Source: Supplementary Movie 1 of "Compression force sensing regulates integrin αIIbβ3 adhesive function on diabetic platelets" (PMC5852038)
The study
The authors ask how diabetes affects platelet adhesion and aggregation under mechanical forces and soluble agonists, using mice made diabetic with streptozotocin, blood from patients, flow chambers and single-platelet force measurements.

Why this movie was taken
It belongs to the first in vivo experiments, the 'needle in situ' model. In an anaesthetised C57BL/6J mouse, a glass microinjector needle (tip 2–3 µm) is inserted into the lumen of a mesenteric vessel (100–200 µm wide) to disturb blood flow locally, and the region around the tip is filmed. Left panel: control, non-diabetic mouse (Non-DM). Right panel: diabetic mouse (DM), 7–10 weeks after streptozotocin. Intravital DIC microscopy, ×40 objective, greyscale, with no fluorescent marker. The file opens with a text card. The clock, in the left panel, reads 03:00 min near the end; filming covers about 3 min after needle insertion. Scale bars 50 µm. Whether the vessels are venules or arterioles is not stated for this movie.

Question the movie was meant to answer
How do platelets behave around the needle tip over time in a non-diabetic and a diabetic mouse?

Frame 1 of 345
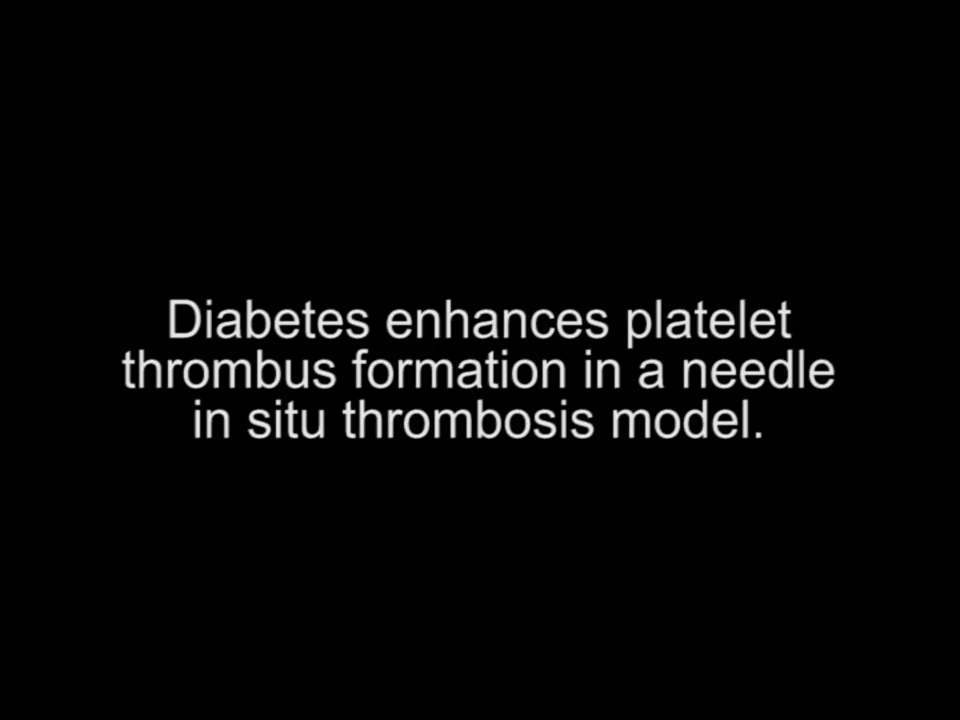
Platelets in a mesenteric vessel normally travel near the wall, pushed outward by red cells, and stay quiescent because intact endothelium releases nitric oxide and prostacyclin and hides collagen. A fine glass needle in the lumen changes this. Blood accelerates around the tip and slows behind it, and in other studies of such disturbed flow, platelets tether through GPIb and von Willebrand factor, then hold through integrin αIIbβ3. They build loosely packed aggregates of discoid platelets, which grow where shear falls and shed pieces downstream. The needle also punctures the wall, so exposed collagen, tissue factor and thrombin, or protein adsorbed to the glass, could contribute; the movie alone may not separate these from flow.

The experiment asks whether platelets in a mouse diabetic for 7–10 weeks respond differently to this disturbance. Long hyperglycaemia could act on the platelets themselves, on plasma von Willebrand factor or on the endothelium, and whole-animal filming cannot tell which. Without a label, aggregates will have to be recognised by their texture and by staying put while blood streams past.

No tissue is visible yet: this frame is a title card announcing enhanced thrombus formation in diabetes, which is the authors' conclusion, so the starting state of both vessels remains unknown.

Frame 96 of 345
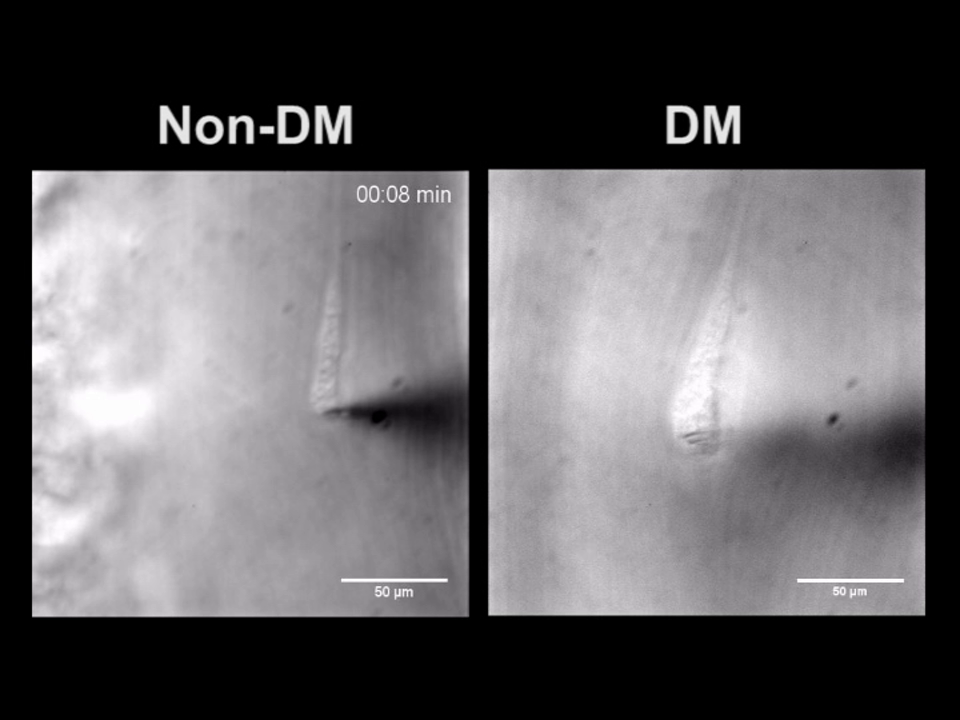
By 8 s on the clock, platelets have apparently already gathered at the needle tip in both mice. Each vessel holds a pale, granular, stationary-looking wedge, broad at the glass and tapering along the axis of the blood streaks; the blurred red-cell stream is excluded from it. The taper probably points downstream, where the needle shelters platelets from shear and new arrivals can stick to those already held. The fine line beyond each wedge could be a strand of platelets or just a red-cell-poor wake.

The diabetic mouse's aggregate is already larger, about 25 µm wide at its base and 90 µm long, against roughly 12 by 65 µm in the control. Such speed fits rapid tethering and integrin-mediated cohesion, probably before much fibrin could form, but the movie shows neither receptors nor fibrin. The first seconds of assembly were not seen here, and needle placement, local flow or focus could contribute to the difference between these two single vessels.

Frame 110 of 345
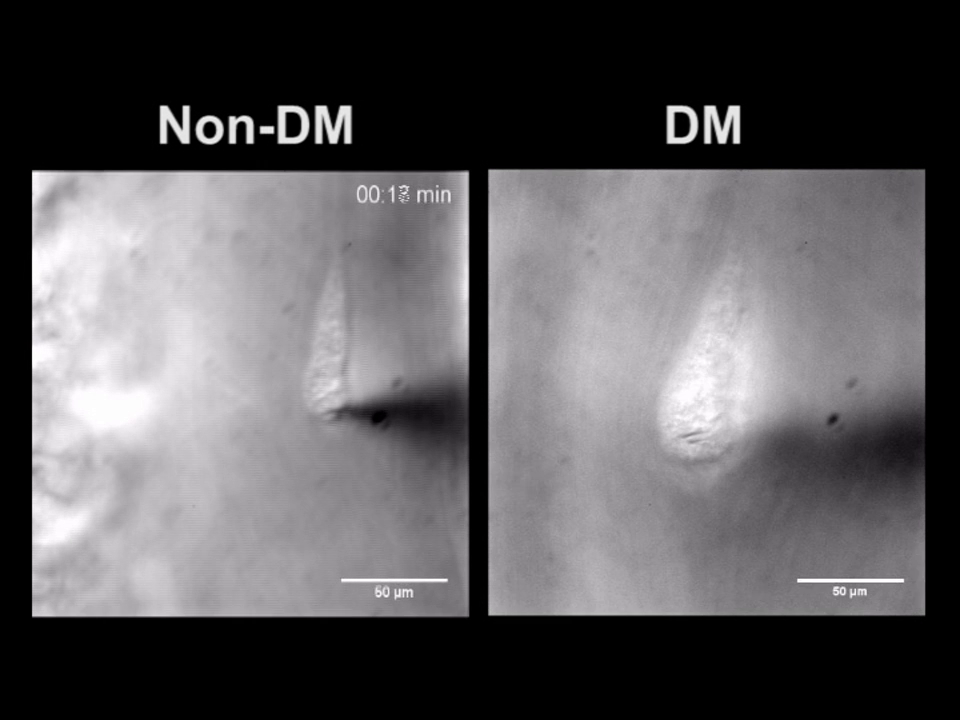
Platelets keep accumulating, and each aggregate is already drawing its own contents toward the needle. Granules in the downstream part move toward the tip at about 0.5 µm/s, against the presumed flow, and those beside the needle at only about 0.1–0.2 µm/s. The outlines do not shorten, so fresh platelets must be joining the far end as older ones are pulled in. This gradient suggests active tightening, by platelet contraction or by tether shortening; drag would push the other way. In other disturbed-flow studies, tethers restructure as discoid aggregates stabilise (PMC6763557).

Both aggregates widen. In about 10 s the diabetic mouse's goes from about 25 to 45 µm and the control's from about 12 to 20 µm. Retracted platelets spreading sideways at the base probably add to capture along the flanks. No large piece is seen breaking away.

In the diabetic vessel the mass also bulges around the tip to its presumed upstream side, so wake shelter cannot be the whole explanation; adhesion to glass or to captured platelets may contribute. Proportional widening is similar in both mice, so a larger starting surface could explain part of the diabetic mouse's bigger absolute gain.

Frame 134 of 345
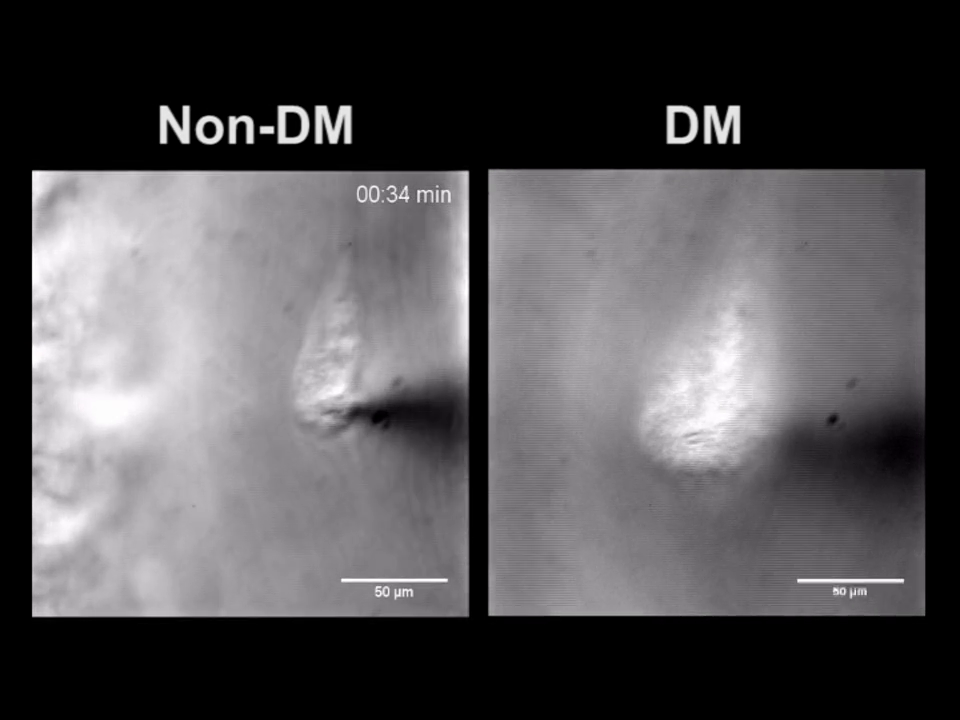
Platelets are still added faster than they are lost, while the aggregates keep pulling their contents toward the needle. In both mice, granules in the downstream half move toward the tip at about 0.5 µm/s, slowing to about 0.2–0.3 µm/s nearer the glass. The control's length nevertheless creeps from about 66 to 75 µm and the diabetic's does not shorten, so arrivals in the wake more than replace what is drawn in. Accretion at the far end and tightening toward the anchor together turn the wedges into broader masses: the control's widens from roughly 20 to 33 µm and the diabetic's from about 45 to 62 µm. The downstream points look fainter, which fits a thin, loosely held end, but no piece is seen leaving.

The control's platelets now also gather on the presumed upstream side of the needle tip, so this is not peculiar to diabetes. Adhesion to glass or already captured platelets probably helps in both mice.

The diabetic aggregate's texture becomes coarser and patchier, consistent with thickening or uneven packing; DIC cannot show activation or fibrin. Its sideways growth has slowed, and its proportional gain no longer exceeds the control's: its clearest advantage remains the early lead in size.

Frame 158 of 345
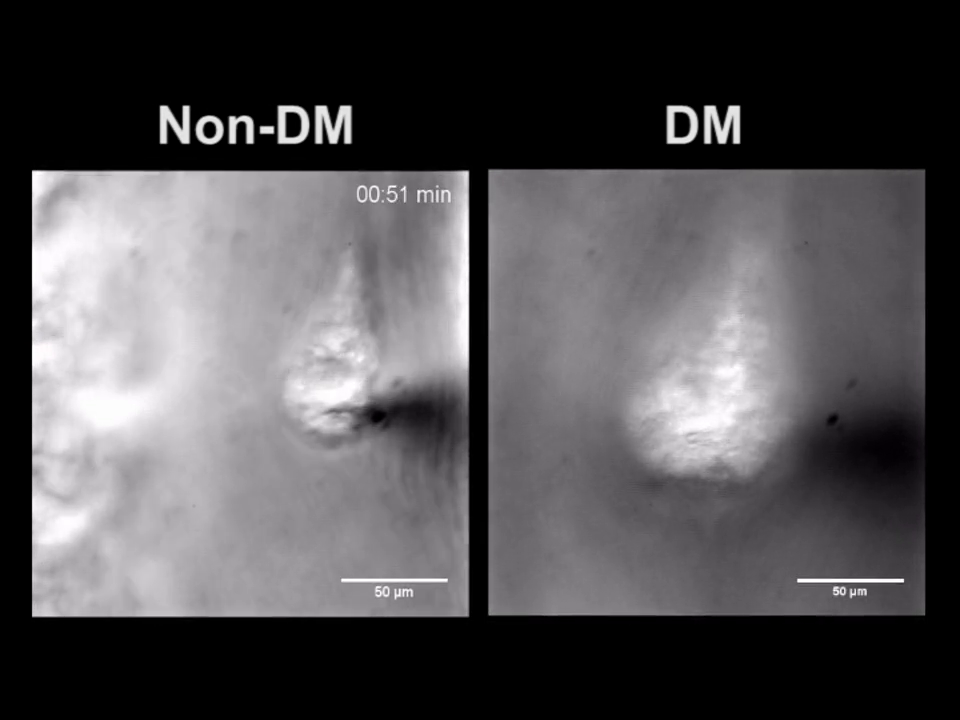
Capture still outpaces loss in both mice, but inward tightening is slowing. Over 17 s the control's aggregate widens from about 33 to 44 µm and the diabetic's from about 62 to 76 µm. Platelets are added on both flanks, and in the control they now surround the needle tip and extend slightly along its shaft, so glass-bound or already captured platelets probably serve as the landing surface.

The control's coarse granules shift in an ordered way: they still move toward the tip, at about 0.4 µm/s downstream and 0.2 µm/s near the glass. In the diabetic mouse this has fallen to about 0.35 µm/s downstream and less than 0.2 µm/s nearer the needle, as if its interior is already becoming compact. A solid plug would not deform like this, so both masses are still soft.

Despite the pull, both keep a downstream taper, and the control's reaches about 80 µm from the needle. Platelets must therefore be settling in the sheltered wake, though no individual arrivals can be followed.

The control's proportional widening now exceeds the diabetic's, while absolute gains are similar. Diabetes thus still shows mainly as a larger aggregate, not clearly faster growth at this stage.

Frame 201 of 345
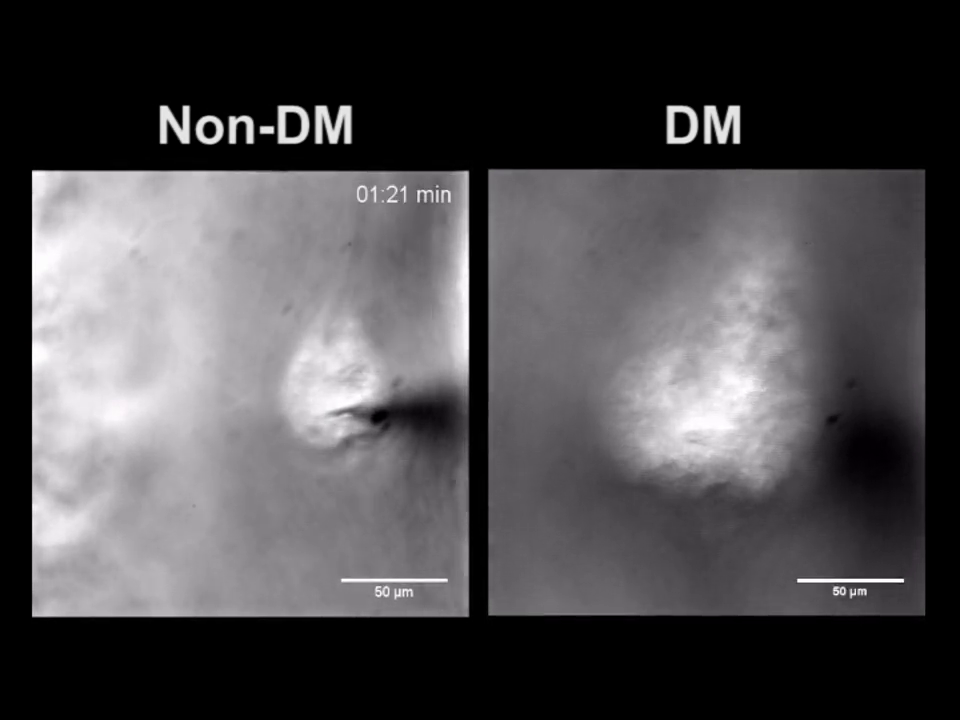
The two mice now diverge: the control's platelet aggregate loses its downstream part, while the diabetic's keeps growing. In the control, inward tightening dies away to about 0.1 µm/s as platelets extend the tail into a thick, granular strand. By 01:04 the strand reaches almost 100 µm from the needle, and the body peaks near 50 µm wide. One frame later, at 01:05, the strand is gone, leaving a rounded body about 55 µm long with its texture still sharp. Loss within about 0.7 s, with focus unchanged, fits detachment of a whole strand, probably where drag exceeded weak platelet-platelet bonds; the piece itself is not caught in flight. A short taper forms again within seconds, so capture continues, but the body ends slightly narrower, near 46–49 µm. From about 01:08 its granules blur into a smoother mass; closer packing is possible, but focus or illumination also changed.

The diabetic aggregate widens from about 76 to 95 µm, thickens along its downstream shoulder and keeps its tail. Its lumpy, ragged margin suggests clusters packed unevenly. Capture therefore still exceeds loss, whether through stronger bonds, greater recruitment or shelter behind the larger mass. Diabetes now shows as more sustained growth, beyond the early lead in size, but still in one vessel per condition.

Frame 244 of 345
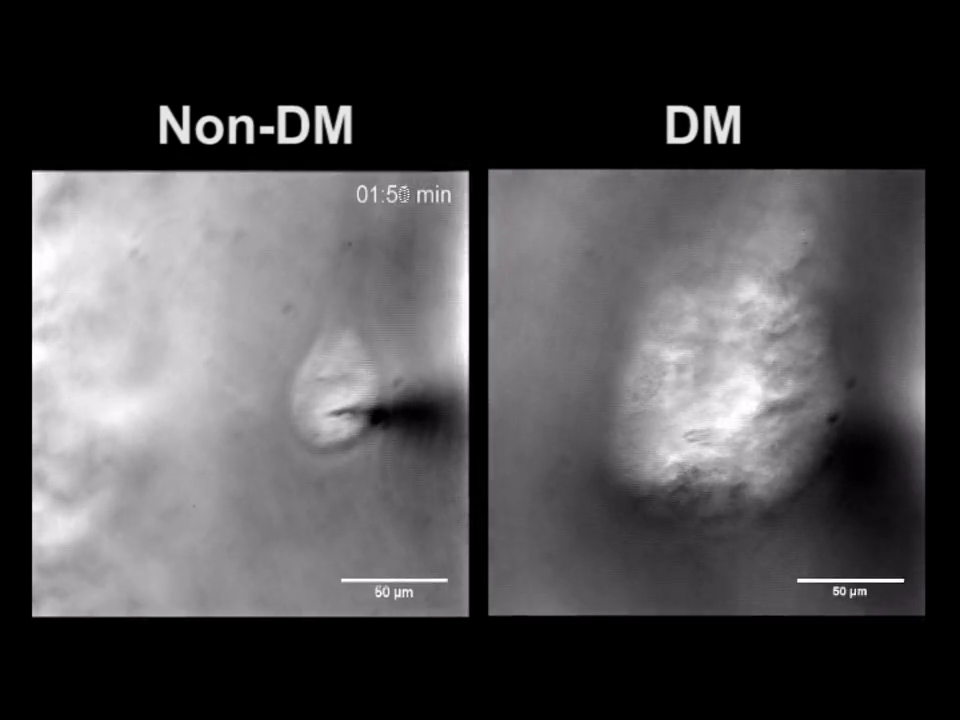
The control's aggregate is now losing platelets, while the diabetic's gains little net width and rearranges. In the control, texture over the downstream half no longer moves toward the needle; it slides away from it at roughly 0.3 µm/s, while the part beside the tip stays put. Loosely held outer platelets are probably being dragged over a fixed core into the tail. That tail reaches about 65 µm from the needle by 01:32 and is gone by 01:36; a thinner one forms by 01:46 and is lost by 01:49. The body shrinks from about 46 to 40 µm wide and loses its ragged upstream fringe. Surface drift followed by shedding explains this better than tightening alone, although again no piece is seen leaving.

The diabetic aggregate widens to about 115 µm near 01:40, expanding toward the needle shaft and filling its downstream shoulders. Its opposite flank then draws back, leaving about 105 µm. Texture in its downstream part still moves slowly toward the needle, so this mouse retains the inward pull the control has lost. Its tail persists throughout. The oblique furrows look deeper late on, but the needle tip sharpens at the same time, so focus contributes. Stronger cohesion and simply greater size and shelter remain possible explanations.

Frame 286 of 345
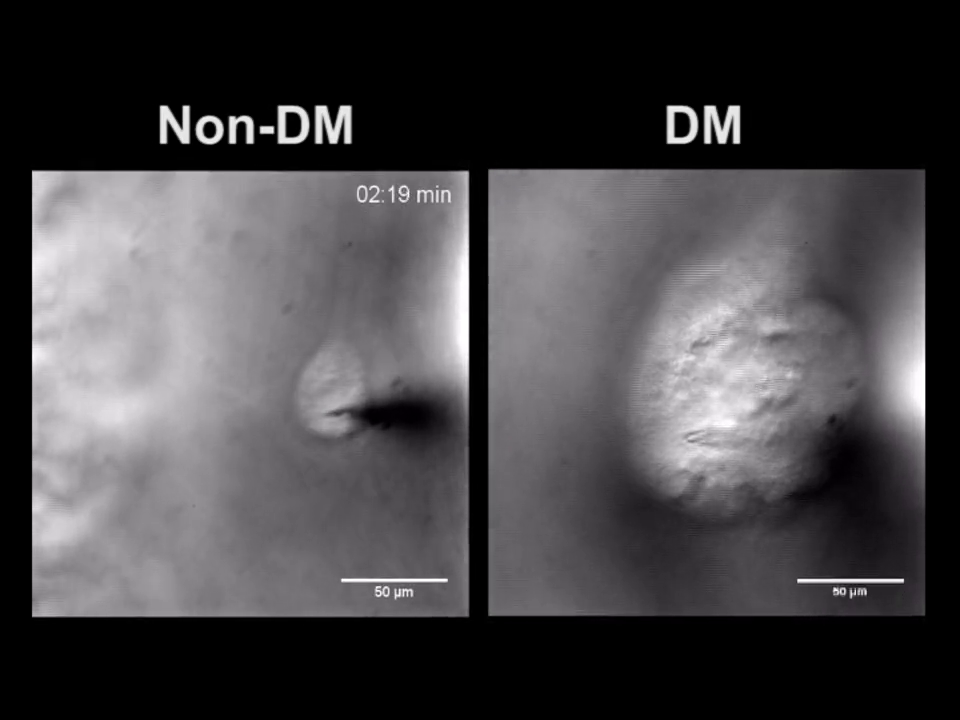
The two aggregates diverge further: the control's keeps shrinking, while the diabetic's holds its interior, renews its margins and loses a tail. The control falls from about 40 to 31 µm wide. Its flank texture still slides downstream at about 0.3 µm/s, and a pointed tail present at 02:12 is blunt by 02:19, so platelets still arrive but are carried off faster.

In the diabetic mouse, a granular tail drifts downstream at roughly 0.7–1 µm/s and at about 02:06 is replaced, within one frame, by a short smooth taper. The body's sharpness does not change, so diabetic platelets probably shed here too. The loss spares the body. Platelets build a rounded, fine-textured lobe beside the needle shaft, while the opposite flank retreats slightly, so width reaches only about 110 µm.

Within the body, texture near the downstream end moves toward the needle at about 0.3 µm/s, whereas furrows in the middle and beside the tip barely move. (The paired line there is probably the needle tip itself.) A compact core pulling in its downstream layer would give this pattern. Integrin bonds, contraction or early fibrin could support it; DIC cannot distinguish them.

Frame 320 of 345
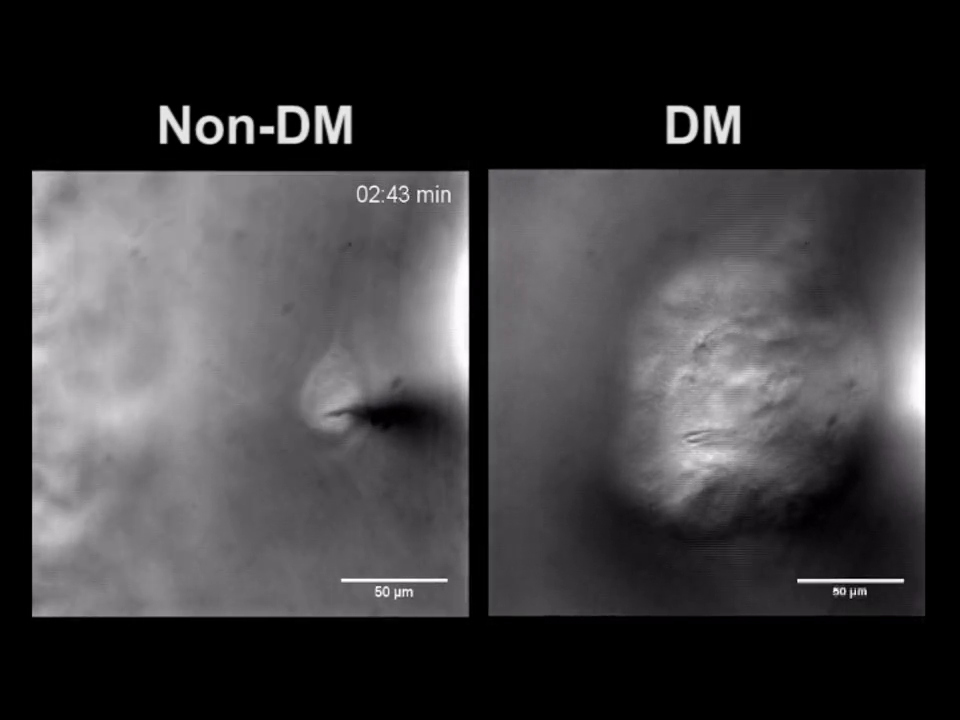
The control's aggregate keeps losing ground while the diabetic's persists and spreads slightly. Over 24 s the control's body narrows from about 31 to 26–28 µm. Its tail sharpens by 02:24, blunts by 02:31–02:35, sharpens again by 02:39, then shortens. Fresh platelets are therefore probably still captured in the wake but held too weakly to stay.

In the diabetic mouse, the shaft-side lobe reaches farther along the needle and, from about 02:35, the opposite flank begins to advance, bringing total width to roughly 120 µm. Texture near the downstream end is still drawn toward the needle at about 0.25 µm/s, slowing to almost nothing beside the tip, so tightening continues while the margins spread. The upstream border becomes ragged again, through new arrivals or displaced clusters. The downstream end becomes rounder and its tail fades to haze, suggesting local loss with inward pull, though softer focus could contribute.

In both vessels a bright zone has grown inward from the wall above the needle. It could be a red-cell-free plug at the puncture or shifting wall tissue. Either would mean that the vessel injury is also changing, so altered flow at the tip may not be the only stimulus.

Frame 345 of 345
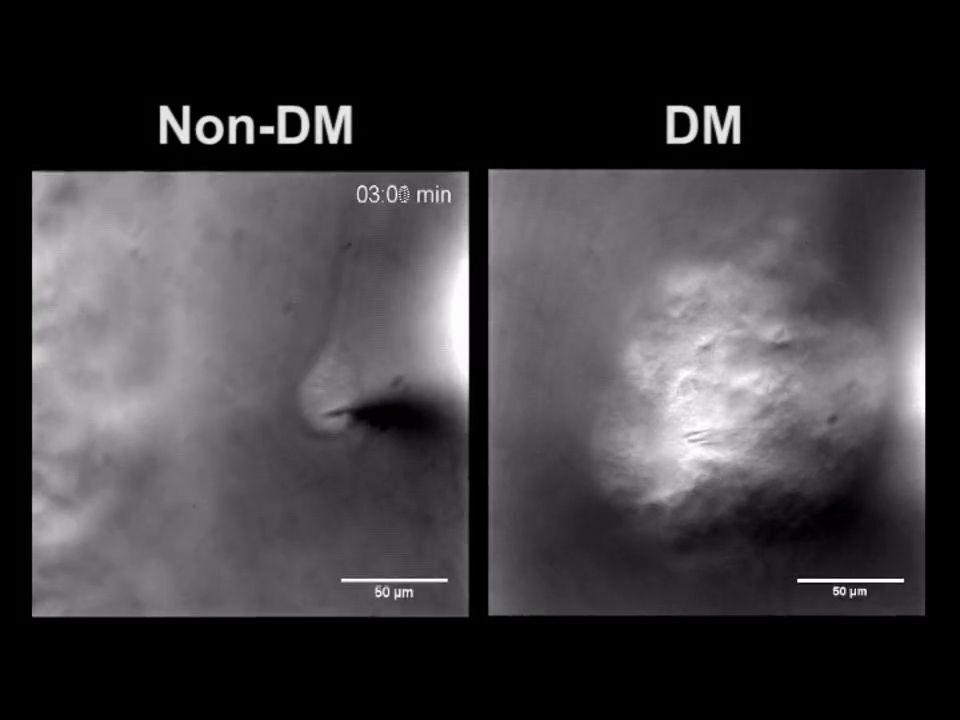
The diabetic aggregate changes shape around a firmly held interior, while the control's stays small. Since 02:43, diabetic platelets have steadily pushed out a granular lobe on the flank away from the needle shaft, beside the tip. That margin advances by more than 10 µm, raising maximum width from roughly 120 to 135–140 µm by 03:00. Texture inside the lobe itself moves outward, at about 0.3 µm/s, more slowly than the margin. Drag is therefore probably displacing loosely bound clusters sideways while new platelets are added, and the extra width need not all be extra mass. Texture near the downstream end is still drawn slowly toward the needle, and furrows beside the tip stay put. The upstream border recedes a little, and faint downstream wisps could be platelets shedding or collecting in the wake.

The control's body holds near 26 µm. Its tail is sharp at 02:52–02:56 and short again by 03:00, so capture and loss now roughly balance.

Overall, control platelets aggregate transiently, peaking near one minute, then slide downstream and are lost, whereas diabetic platelets build, tighten and retain a far larger mass. With one vessel each, stickier platelets, plasma factors and local flow cannot be separated.

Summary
Platelets caught where a needle disturbs flow build an aggregate whose size reflects capture, tightening and loss. In other disturbed-flow studies, GPIb–von Willebrand factor tethers hold platelets loosely at the surface and αIIbβ3 bonds consolidate the core (PMC6763557); neither is visible here. By 8 s both mice hold granular wedges tapering along the presumed downstream wake, about 12 µm wide in the control and 25 µm in the diabetic. Until about 51 s both widen, to 44 and 76 µm, while their granules are drawn toward the needle at up to 0.5 µm/s and new platelets renew the far end. The control peaks near 50 µm wide and 100 µm long at 01:04. At 01:05 its strand vanishes within one frame; then its outer texture slides downstream at about 0.3 µm/s as the body shrinks to about 26 µm. The diabetic aggregate reaches about 95 µm by 01:21, 110 µm by 02:19 and 135–140 µm by 03:00. It also appears to shed a tail, near 02:06, but its downstream part keeps being drawn toward a nearly fixed interior.

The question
Control platelets aggregate transiently around the tip, whereas diabetic platelets build a larger aggregate that persists to the end of filming. Frame 110 (00:18) shows the diabetic's early lead; frames 177 and 178 show the control's strand before and after its loss; frames 201, 286 and 345 show the widening gap. The movie answers clearly for these two vessels but only partly for diabetes in general. In the paper's second movie, a vehicle-treated diabetic mouse again retains a large aggregate at two minutes (about 120 µm wide), while one given the PI3Kβ inhibitor TGX221 peaks near 45 µm and shrinks below 20 µm, much like this control. That makes chance needle placement a less likely explanation and points to signalling through PI3Kβ. Early proportional growth was similar, so retention distinguishes the mice more clearly than growth rate. DIC outlines cannot give platelet number, activation or mechanism.

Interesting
First, both aggregates pull their contents toward the needle against the presumed flow, fastest at the far end. The control loses this pull by about one minute and then drifts the other way; the diabetic keeps it. Confidence is high for the early motion, moderate for the later contrast, because focus varies. Actomyosin contraction or tether shortening could cause it; track labelled platelets with a myosin inhibitor or αIIbβ3 blockade.

Second, the control's tail repeatedly forms and disappears, including at 01:04–01:05, 01:32–01:36 and 01:46–01:49. This could be cyclic capture and embolisation. Confidence is high for the tail changes, moderate for shedding. Fast imaging of labelled platelets, with emboli counted downstream, would test it.

Third, platelets collect on the presumed upstream side and along the needle in both mice, and a bright zone grows at the wall beside the needle. Glass-bound protein or puncture injury may therefore add to the flow stimulus; confidence is low to moderate. Compare passivated and plain needles, with flow tracers, and block von Willebrand factor or thrombin separately.

